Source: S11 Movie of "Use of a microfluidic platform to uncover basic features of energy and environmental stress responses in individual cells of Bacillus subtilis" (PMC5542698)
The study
The authors grow B. subtilis in microfluidic side channels under constant medium flow, add a stressor to the flow, and follow single-cell lineages to study activation of the general stress-response sigma factor σB. Environmental stress is sensed through stressosomes, complexes that contain RsbR proteins.

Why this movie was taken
It is one of a set in which strains making only one of the four RsbR paralogs are given the same ethanol stress. This strain (MTC1761) has RsbRA only (rsbRB, rsbRC, rsbRD and ytvA deleted) and is immotile (hag A233V). Greyscale GFP-channel images show the PrsbV-mNeonGreen reporter of σB activity (brighter when more reporter is present). Eight representative lineages stand side by side in vertical channels, mother cells at the bottom, feeding/waste channel toward the top. Images every 10 min at about 37°C; printed clock in hours:minutes, 00:00 to 25:40. The "+2% ethanol" label appears when ethanol is introduced; it then stays in the medium. No scale bar.

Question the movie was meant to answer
Does reporter brightness in RsbRA-only cells change after ethanol is added, and if so when, for how long, and how alike are the lineages?

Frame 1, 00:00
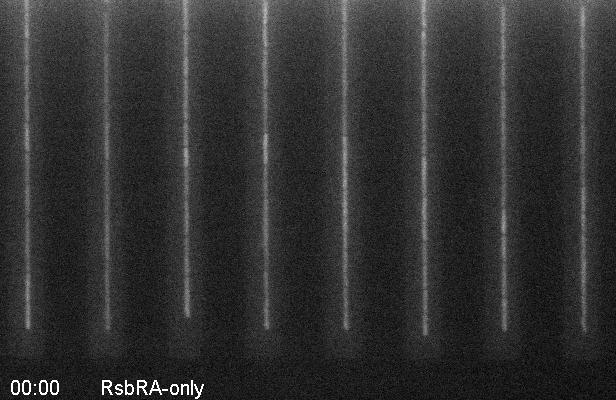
Eight unstressed *B. subtilis* lineages are keeping σB at a low, basal output: before any ethanol label appears, PrsbV-mNeonGreen is dim in every column. Each column is a file of cells descended from a mother cell at the closed end. Growth and division should push daughters toward the feeding channel, where flow removes them, so the mother's response can be followed over many generations.

From other work, the anti-sigma factor RsbW holds σB inactive in unstressed cells, while stressosomes of RsbR paralogs and RsbS sequester RsbT. Stress makes RsbT phosphorylate stressosome proteins and leave to activate the phosphatase RsbU. RsbU dephosphorylates RsbV, which then binds RsbW and frees σB. Because σB transcribes its own operon from the rsbV promoter, the reporter reads out its activity, lagging by transcription and fluorophore maturation; as a probably stable protein, it then fades mainly by growth dilution.

Here RsbRA is the only paralog left, so the experiment asks what timing and duration of ethanol response it supports alone. Short stretches within some files are modestly brighter than their neighbours, and the second lineage is dimmer overall, which probably reflects small differences in basal σB activity or inherited reporter. One frame cannot show whether these are pulses, and cell boundaries are not resolved.

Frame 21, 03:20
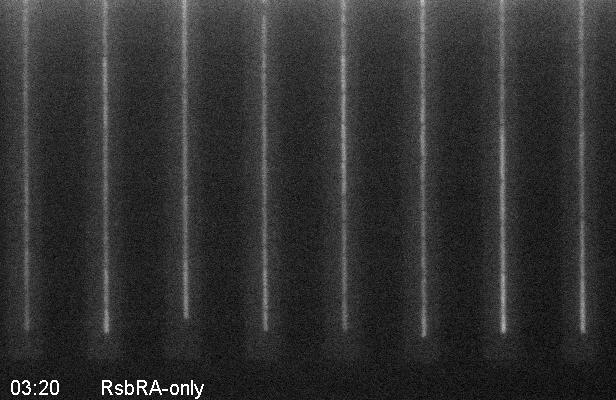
Before ethanol arrives, the RsbRA-only cells still hold σB near its basal level, but individual cells fluctuate around it independently. The clearest case is the third lineage: reporter rises in cells at the closed end by 00:30, then fades over roughly the next hour and a half, while neighbouring lineages do not follow. The eighth sends a separate bright stretch outward between 01:10 and 02:10. A short bright stretch in the inner third of the fifth lineage at 02:50 becomes the longer, dimmer stretch nearer the feeding channel by 03:20, as expected if growth dilutes inherited reporter while pushing progeny outward. Cells double about every 23 minutes, so that dilution is fast.

By 03:20 the seventh lineage is modestly brighter over most of its file, and the second has brightened near its mother cell, so its initial dimness was not a fixed trait.

This lack of synchrony argues against a shared change in the medium. Chance release of σB from RsbW could cause such small bursts, but reporter-expression noise is an alternative. Any ethanol response must stand out above this background.

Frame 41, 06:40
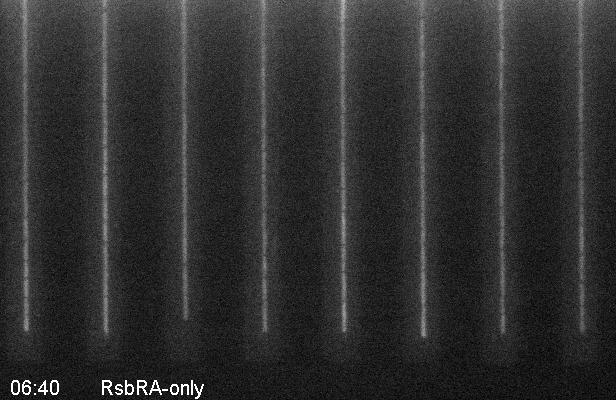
The RsbRA-only cells are still unstressed, with no ethanol label yet, and their σB output stays basal apart from brief, isolated bursts. Two are equally strong. In the seventh lineage, cells at the closed end brighten steadily from 03:10 to 03:40. In the sixth, a short stretch just outward of the mother cell roughly doubles its reporter between 03:30 and 03:40, while cells on both sides stay dim. By 04:20 it is a longer, fainter stretch about three times as far out, and by 05:00 it is hard to distinguish. Such a fade fits a short burst of synthesis diluted among growing descendants.

The seventh lineage's burst ends differently: its file breaks into separated pieces at 03:40, and by 03:50 the bright closed-end cells are gone, so cells were lost there rather than σB switched off. Relatives refill that end by 04:30. The eighth has a mid-file gap at 03:50 and loses its closed-end cells by 04:20, refilling only around 06:00. Cell loss therefore occurs without ethanol.

Doubling now takes about 26 minutes, and the second lineage, cut short at its open end at 06:10, refills by 06:40. By then all eight are nearly uniformly dim, so the bursts leave no lasting activation.

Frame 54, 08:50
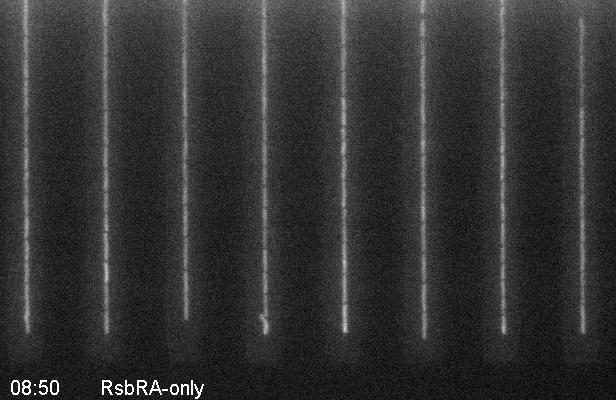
The RsbRA-only cells are still growing unstressed, and σB output again consists of a basal level plus short, uncoordinated bursts. The clearest is in the fifth lineage, where a short stretch midway along the file brightens by 07:00. By 07:20 it is about 1.6 times as far from the mother cell, and by 07:40 it is probably the faint stretch near the open end. This movement implies a doubling time of roughly half an hour, and all eight files expand at a similar pace. Growth has therefore slowed from about 23 minutes per doubling in the first hours, before any ethanol, perhaps because the cells are still adjusting to the device or medium. Dilution can still carry away a stable reporter within an hour or so. Another bright stretch appears near the mother end of the second lineage by 08:50.

From 08:10, all files look crisper and slightly brighter; sharper focus could explain this, so I would not call it a shared rise in σB activity. In the sixth lineage, cells at the closed end are cut off by a gap at 07:10 and gone by 07:20, and their relatives refill the space by 07:40. By 08:50, cells at the fourth lineage's closed end are kinked, probably from crowding.

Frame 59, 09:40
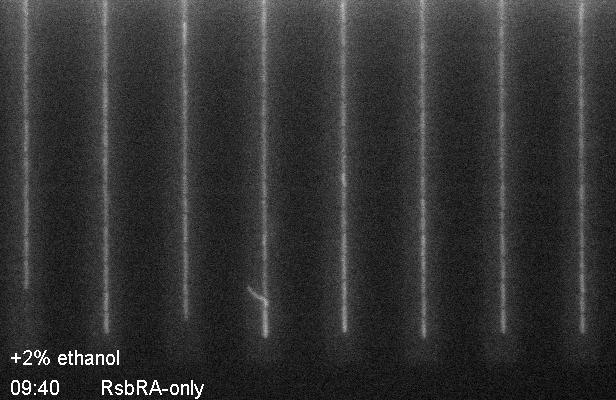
Forty minutes after the ethanol label appears at 09:00, the RsbRA-only cells show no shared rise in σB output. All eight files remain near basal brightness, with only isolated bright stretches, such as one midway along the fifth lineage at 09:40 that resembles the pre-stress bursts. Ethanol may still be reaching the cells, RsbT release may be weak so far, or new reporter may still be maturing; the frames cannot separate these. The files lose their crispness at 09:00, supporting focus as the cause of the earlier brightening.

In the first lineage, cells at the closed end are bright at 09:10, faint by 09:20 and nearly gone by 09:30, while the rest of the file stays in place. That is too fast for growth dilution, so those cells probably lysed or leaked reporter, although loss of focus is possible. With one case, I cannot blame ethanol.

The kinked cell in the fourth lineage lengthens sideways out of its file, so growth continues.

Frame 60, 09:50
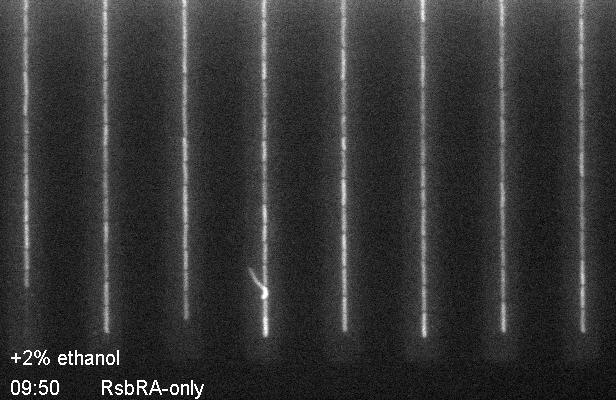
The RsbRA-only cells are probably starting a σB response to ethanol: 50 minutes after the label appeared, all eight lineages brighten within one 10-minute interval, where earlier bursts rose in one file at a time. In the likely chain, RsbRA stressosomes have released RsbT, RsbU has dephosphorylated RsbV, and freed σB is driving new PrsbV-mNeonGreen. Expression and fluorophore maturation mean that release began before this frame.

Sharper focus contributes, since separate rods with dark junctions between them are now resolved; the next frames must show whether the rise persists. Neighbouring cells in the same file differ in brightness, so reporter level is uneven even among close relatives sharing the same medium.

The fourth lineage is brightest at its kink and closed end, but overlapping cells at the bend could add their signals. The first lineage still has not refilled its vacated closed end, consistent with lost cells there.

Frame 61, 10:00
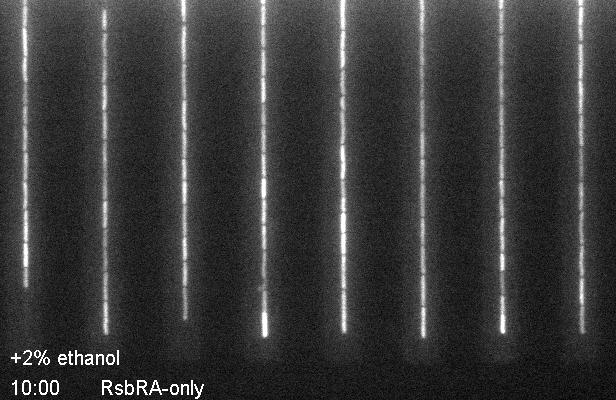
The RsbRA-only cells are continuing their σB response: the rise at 09:50 persists and grows in all eight lineages one hour after the label. Focus looks similar in both frames, so new PrsbV-mNeonGreen is the better explanation, and reporter must now be made faster than growth dilutes it.

The response is shared but uneven. Most lineages gain roughly 35–50% in this one interval, whereas the second and sixth gain only about a fifth to a third, and within the fifth, very bright cells adjoin dimmer ones. Because neighbours meet nearly the same medium, they probably differ in how much RsbT is released, in the RsbV–RsbW balance or in inherited reporter.

In the fourth lineage, the bent cell is gone and only a faint stub remains beside a straight file; it was probably dislodged or lysed. The cell at the closed end is still very bright without that bend, so its signal does not depend on overlap there. The first lineage's vacated end remains empty.

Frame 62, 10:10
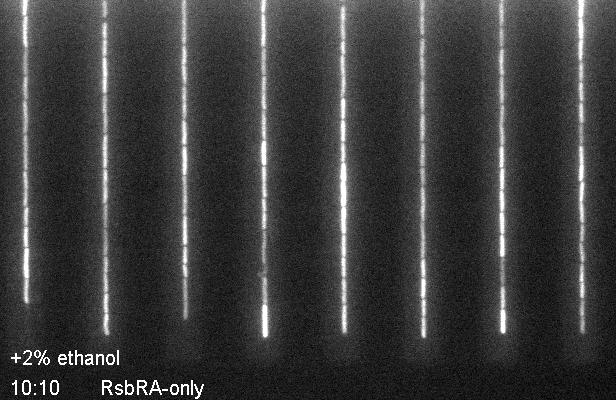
The RsbRA-only cells are still building their σB response 70 minutes after the label. PrsbV-mNeonGreen rises further in most lineages, including cells near the closed end of the sixth and much of the second, two files that had lagged. Those lineages therefore seem to have responded later or more slowly rather than not at all. With ethanol still flowing, synthesis continues to outpace growth dilution.

Cell-to-cell differences are sharpening. In the seventh lineage, a run of cells becomes much brighter while one cell nearer the closed end stays dim between bright neighbours. Its position makes poor ethanol access unlikely, so its own RsbT output, RsbV–RsbW balance or expression capacity probably differs. Mother-end cells also vary, from very bright in the fourth lineage to dim in the third and eighth.

The first lineage now extends partway back into its vacated closed end, so its file is growing or sliding inward.

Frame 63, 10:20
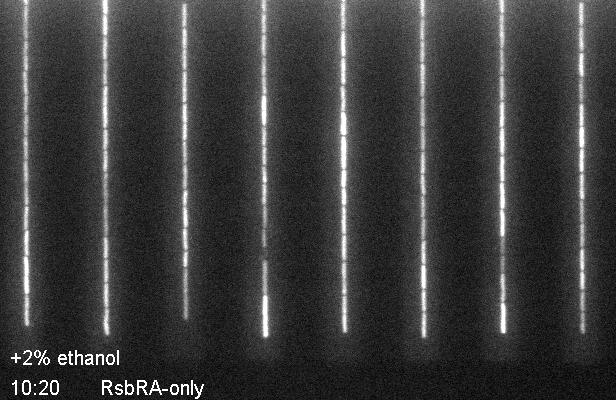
The RsbRA-only cells are sustaining their σB response 80 minutes after the label, but the sharp early rise is over: most lineages are about as bright as at 10:10, with the seventh and eighth still gaining. The brightest cells sit at the display limit, so any further change in them would be hidden, but dimmer cells level off too. The cells keep growing. Bright stretches midway along the fourth and fifth files are about a quarter farther from the closed end, implying a doubling time of roughly half an hour, similar to just before ethanol. Growth alone should therefore dilute a stable reporter by about a fifth per interval, so steady brightness implies that freed σB is still driving synthesis, roughly matching dilution.

Cell-to-cell differences also persist. The seventh lineage's dim stretch lengthens and moves outward while the cells flanking it stay bright, and the third and eighth mother cells remain dim.

In the fourth lineage, the stub beside the file is gone, and a short, nearly dark segment now interrupts the file, probably a remnant of a lysed cell. The first lineage has almost refilled its closed end, with bright cells shifting inward and its end cell lengthening.

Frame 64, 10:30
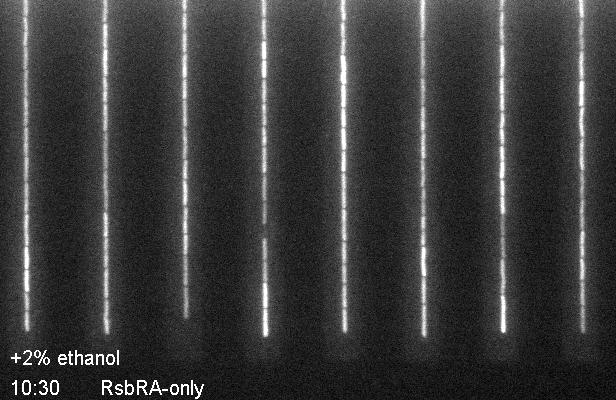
The RsbRA-only cells are at the turning point of their σB response 90 minutes after the label. PrsbV-mNeonGreen stays well above pre-stress levels, but all eight lineages dip by a few percent although focus is as sharp as before. New synthesis has therefore probably begun to fall slightly behind dilution everywhere. The dip is much smaller than the fifth that growth would remove if synthesis had stopped, so freed σB is still active. Cells near the closed end of the sixth lineage, among the last to respond, simply stay bright.

Growth continues at a similar pace. In the seventh lineage, the boundary between dim and bright cells moves about a quarter farther from the closed end, and the dim stretch lengthens while staying dim. Its members therefore share a low reporter level, probably from common ancestry. The nearly dark segment in the fourth is carried outward without clearly lengthening while its neighbours grow, supporting the idea that it is a remnant of a lysed cell.

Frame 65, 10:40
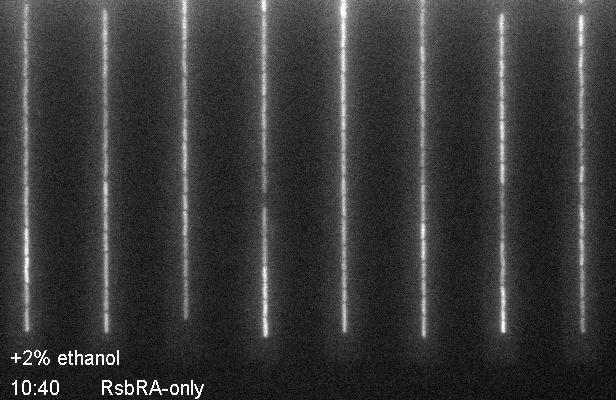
The RsbRA-only cells are probably reducing their σB output 100 minutes after the label: PrsbV-mNeonGreen dims by a fifth to a third in all eight lineages within one interval, the first large shared fall since ethanol arrived. Growth remains fast. The seventh lineage's dim–bright boundary and the fourth's dark segment each move about a quarter farther from the closed end, so even a complete stop in synthesis would dilute a stable reporter by only about a fifth. Most lineages fall by more than that, and cell junctions are less crisp, so softer focus probably adds to the drop; later frames must show whether it lasts.

If it does, RsbT is probably being recaptured by stressosomes while ethanol is still flowing. Relative differences survive, with mother-end cells of the fourth and seventh lineages still bright and the third and eighth dim. The fourth's dark segment again moves without lengthening, as expected of a non-growing remnant.

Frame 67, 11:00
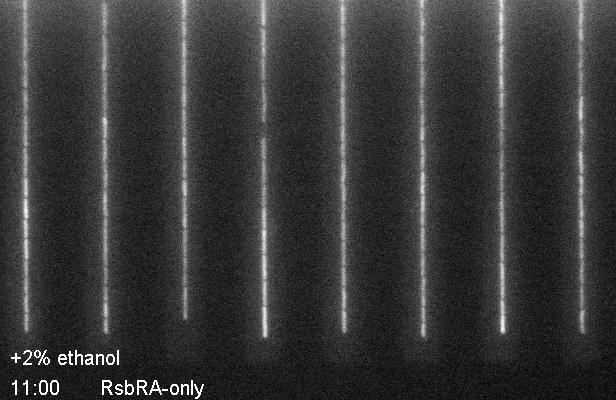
The RsbRA-only cells are probably letting their σB response decline two hours after the label: the fall seen at 10:40 is not reversed, and PrsbV-mNeonGreen drifts lower in most files with ethanol still flowing. Softer focus still contributes, so I trust the direction more than the size.

Growth accounts for much of it. The fourth lineage's dark segment moves about 1.5 times as far from the closed end in 20 minutes, again a doubling time near half an hour, so a complete stop in synthesis would leave about two-thirds of a stable reporter. Cells have not returned to basal brightness, and some σB-driven synthesis probably continues. The fifth lineage also looks dimmer because its brightest cells have been pushed outward, leaving a more even file.

The seventh lineage's bright mother-end stretch lengthens by about 1.6 times while staying brighter than its neighbours, so descendants keep a high reporter level by inheritance, continued synthesis or both. The fourth's dark segment hardly lengthens.

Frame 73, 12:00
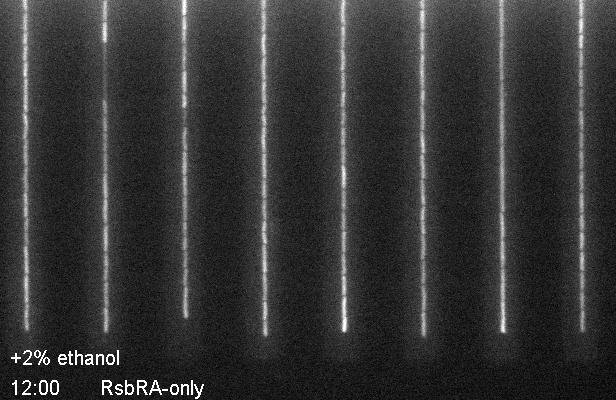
The RsbRA-only cells are still winding their σB response down three hours after the label, but slowly. The fall noted at 11:00 continues, partly hidden because the files come into sharper focus at 11:30. Between 11:30 and 12:00, with focus steady, reporter drops in every lineage, by about a tenth on average. Cells still double about every 34 minutes, so a complete stop in synthesis would have left only about a third of a stable reporter an hour after 11:00. Far more remains, so synthesis continues at a reduced rate. Some RsbT may stay free and keep RsbU active. However, in the companion movie of cells lacking RsbU, reporter also settles 40–50% above its pre-ethanol level, without an early peak, so part of this remainder may not need the stressosome route.

Lineages now differ in timing. The fifth lineage's mother cell brightens by 11:40 and stays bright, whereas the seventh's remains bright as its outer descendants dim.

In the second lineage, a stretch two to three cells long dims abruptly by 11:50 and is nearly dark by 12:00 without lengthening, which suggests lysis or leakage rather than dilution.

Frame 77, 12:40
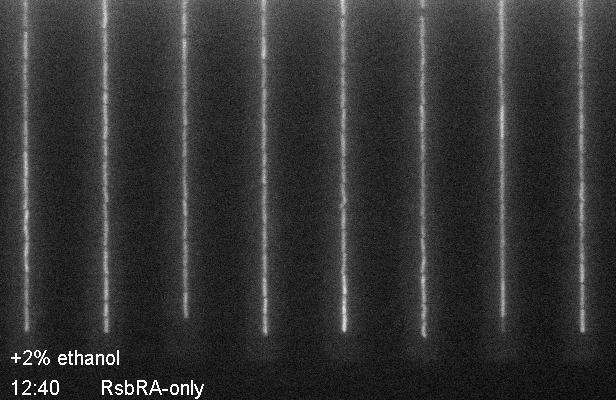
The RsbRA-only cells are keeping an uneven σB output above rest 3 h 40 min after the label, each lineage on its own course. Softer focus at 12:20 makes all the files look dimmer. The fifth lineage's closed-end cells nevertheless stay bright through more than a doubling time, so σB there is probably still driving synthesis, whereas the third lineage becomes dimmer over much of its file, with a modestly brighter stretch at its mother end by 12:40.

In the seventh lineage, the cell at the closed end falls from bright to faint by 12:20 and stays faint. Growth dilution cannot do that in 20 minutes, so it probably lysed or leaked reporter. Its descendants remain in place, and their bright stretch moves outward by about a fifth to a quarter per interval, so growth has not slowed.

That growth pushes the nearly dark segments of the second and third lineages out of view by 12:20 and 12:30. The third's does not lengthen, as expected of a non-growing cell.

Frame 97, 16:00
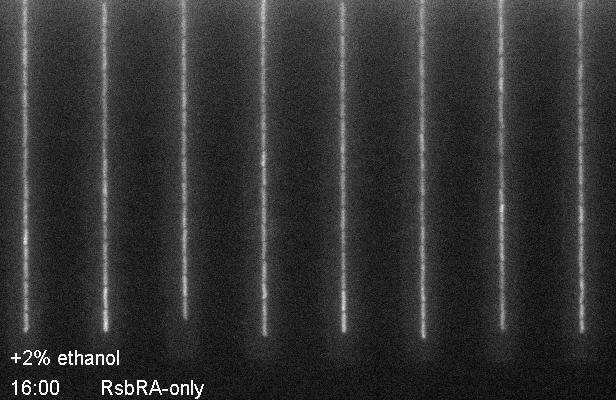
The RsbRA-only cells have passed from a shared response to uncoordinated reporter bursts seven hours after the label: no second rise spans all eight lineages, yet strong bursts arise in single cells while ethanol stays in the medium. In the first lineage, one cell near the closed end is far brighter than its neighbours at 14:50. By 15:30 it is probably the longer, dimmer stretch about twice as far out, at a doubling time of about 36 minutes; it fades less than dilution alone predicts, so synthesis there probably continued for a while. A separate bright cell appears in that file by 16:00. The second and seventh lineages carry bright stretches outward on their own schedules. Chance shifts in the RsbV–RsbW balance or in RsbT release could cause such bursts.

The average level stays about one and a half times its pre-stress value at comparable focus. Slower growth than in the first hours, which dilutes reporter less, could contribute, and so could whatever raises reporter in cells lacking RsbU.

Lineages also survive local losses: the seventh refills its closed end by 15:30, a mid-file gap in the third at 13:50 is closed by 14:00, and the fifth's sideways cell at 13:10 is carried out of view soon after.

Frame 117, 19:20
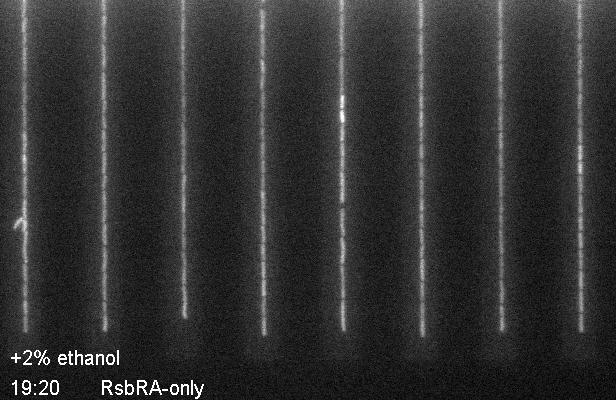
The RsbRA-only cells still show uncoordinated reporter bursts more than ten hours after the ethanol label, with no second rise shared by all eight lineages. The eighth lineage carries a very bright pair of cells at 16:30 and a separate bright stretch by 18:50, the second has a bright cell near its mother end at 17:10, and the fifth develops one by 18:50 that stays bright at 19:20. The third and seventh are by then dim and even. Continued ethanol may leave RsbT release low and noisy, but cells lacking RsbU also produce isolated bursts in a companion movie, so noise in the RsbV–RsbW core or in the other phosphatase branch could suffice. In modelling of this circuit, noise in the core alone can produce random pulses [PMC10431680].

Growth persists: in the first lineage, a cell bends out sideways by 18:50, then lengthens as its attachment point moves about 1.7 times as far from the closed end in 30 minutes. That fits a doubling time of roughly 36 minutes, as in the preceding hours.

A cell-sized gap in the same file moves outward at a similar pace between 17:10 and 17:40 without widening, consistent with a lysed or non-fluorescent cell. The fifth lineage, displaced from its closed end at 18:50, refills it by 19:20.

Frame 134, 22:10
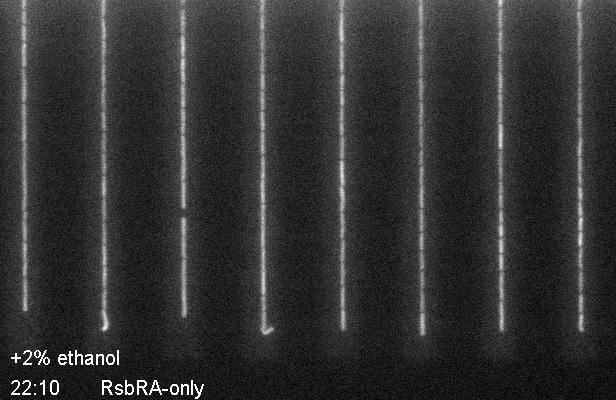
The RsbRA-only cells keep showing scattered reporter bursts 13 hours after the ethanol label, and a quiet lineage can restart. The third, dim and even at 19:20, develops a bright stretch near its closed end by 21:10. By 21:40 this stretch is about twice as far out, as expected of growing descendants carrying reporter outward. The eighth lineage carries out one bright stretch by 19:50 and has another nearer its mother end by 21:40. σB activation therefore probably stays intermittent rather than switching off permanently, whether through RsbT release or through noise downstream of it. All files look dimmer at 20:40 and crisper at 22:10, but focus changes too, so I would not infer a shared second rise.

Lineages also keep meeting local disruptions. A narrow gap in the third moves about 1.6 times as far from the closed end between 21:40 and 22:10 without lengthening, probably a lysed cell. Mother-end cells of the second and fourth become bent, probably by crowding. The first leaves its closed end by 22:10, through loss or displacement.

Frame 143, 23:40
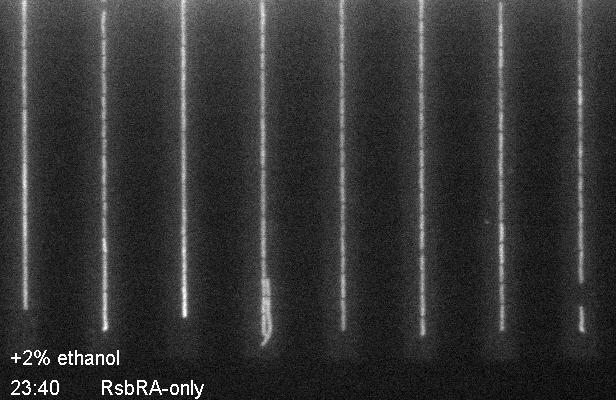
The RsbRA-only cells keep firing separate σB bursts more than 14 hours after the ethanol label. The second lineage's mother end brightens by 23:00, and by 23:40 a bright stretch lies farther outward. The third brightens over several mother-end cells between 23:20 and 23:40, at similar focus and without a matching rise in every lineage. Relatives brightening together probably share inherited reporter or a common RsbT or RsbV–RsbW state.

In the fourth lineage, growth buckles the file at its closed end. The bent cell hooks back by 22:40, and its progeny form a hairpin running beside the file. The folded strand lengthens three- to fourfold by 23:40, close to the 35-minute doubling of the straight files.

The eighth loses signal from a cell-sized segment just outward of its mother-end cell by 23:40, through lysis or displacement. The first never refills its end despite 90 minutes of growth, so a dark remnant may block it.

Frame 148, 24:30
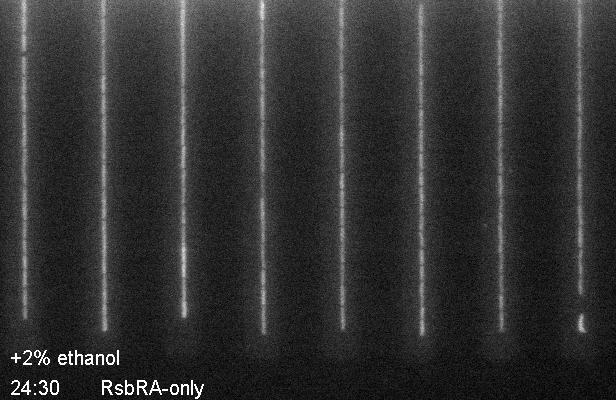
The RsbRA-only cells remain in uncoordinated, low-level σB activity 15.5 hours after the ethanol label. All files look softer and dimmer from 24:00, so focus probably contributes. The third lineage's bright mother-end stretch detaches from the closed end, moving about 1.7 times as far out and lengthening similarly between 24:00 and 24:30. It dims gradually, as expected of reporter diluted by growth with a doubling time of 35–40 minutes. The second lineage's bright cell fades as it is carried outward.

The fourth lineage loses its hairpin between 23:50 and 24:00, leaving one straight file; the folded strand was probably expelled or pulled straight.

The eighth closes its gap by 24:00, but signal from a cell-sized segment in the same place vanishes between 24:10 and 24:20, while the mother-end cell stays bright and bent. Lysis or displacement could repeat there under crowding. The first finally edges into its vacated end from 24:20, so any blockage there was not permanent.

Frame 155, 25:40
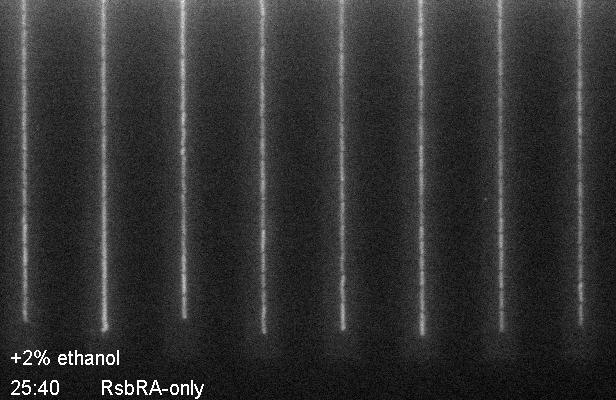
The RsbRA-only cells end the movie still growing quickly and showing uncoordinated reporter bursts, more than 16 hours into ethanol. The third lineage's bright stretch lengthens outward, its leading edge moving about 2.9 times as far from the closed end between 24:40 and 25:30, and it has left the view by 25:40. That gives a doubling time of about 33 minutes, close to the 35 minutes or so at which the files have grown for most of the ethanol period. The eighth lineage carries out its own bright stretch, while the fifth brightens modestly near its mother end.

Cells are also still being lost. The eighth's bright, bent mother-end cell vanishes between 24:30 and 24:40, by lysis or expulsion, and its relatives gradually extend inward to replace it. A cell-sized gap appears in the fourth by 24:40 and rides outward without widening, so a cell there probably lysed.

Overall, RsbRA alone supported one shared rise from about 50 minutes, peaking near 70–80 and largely over by two hours, then uneven, noisy reporter output about one and a half times the pre-stress level. Cells lacking RsbU reach a similar relative elevation in a companion movie, so that remainder need not be signalled by RsbRA.

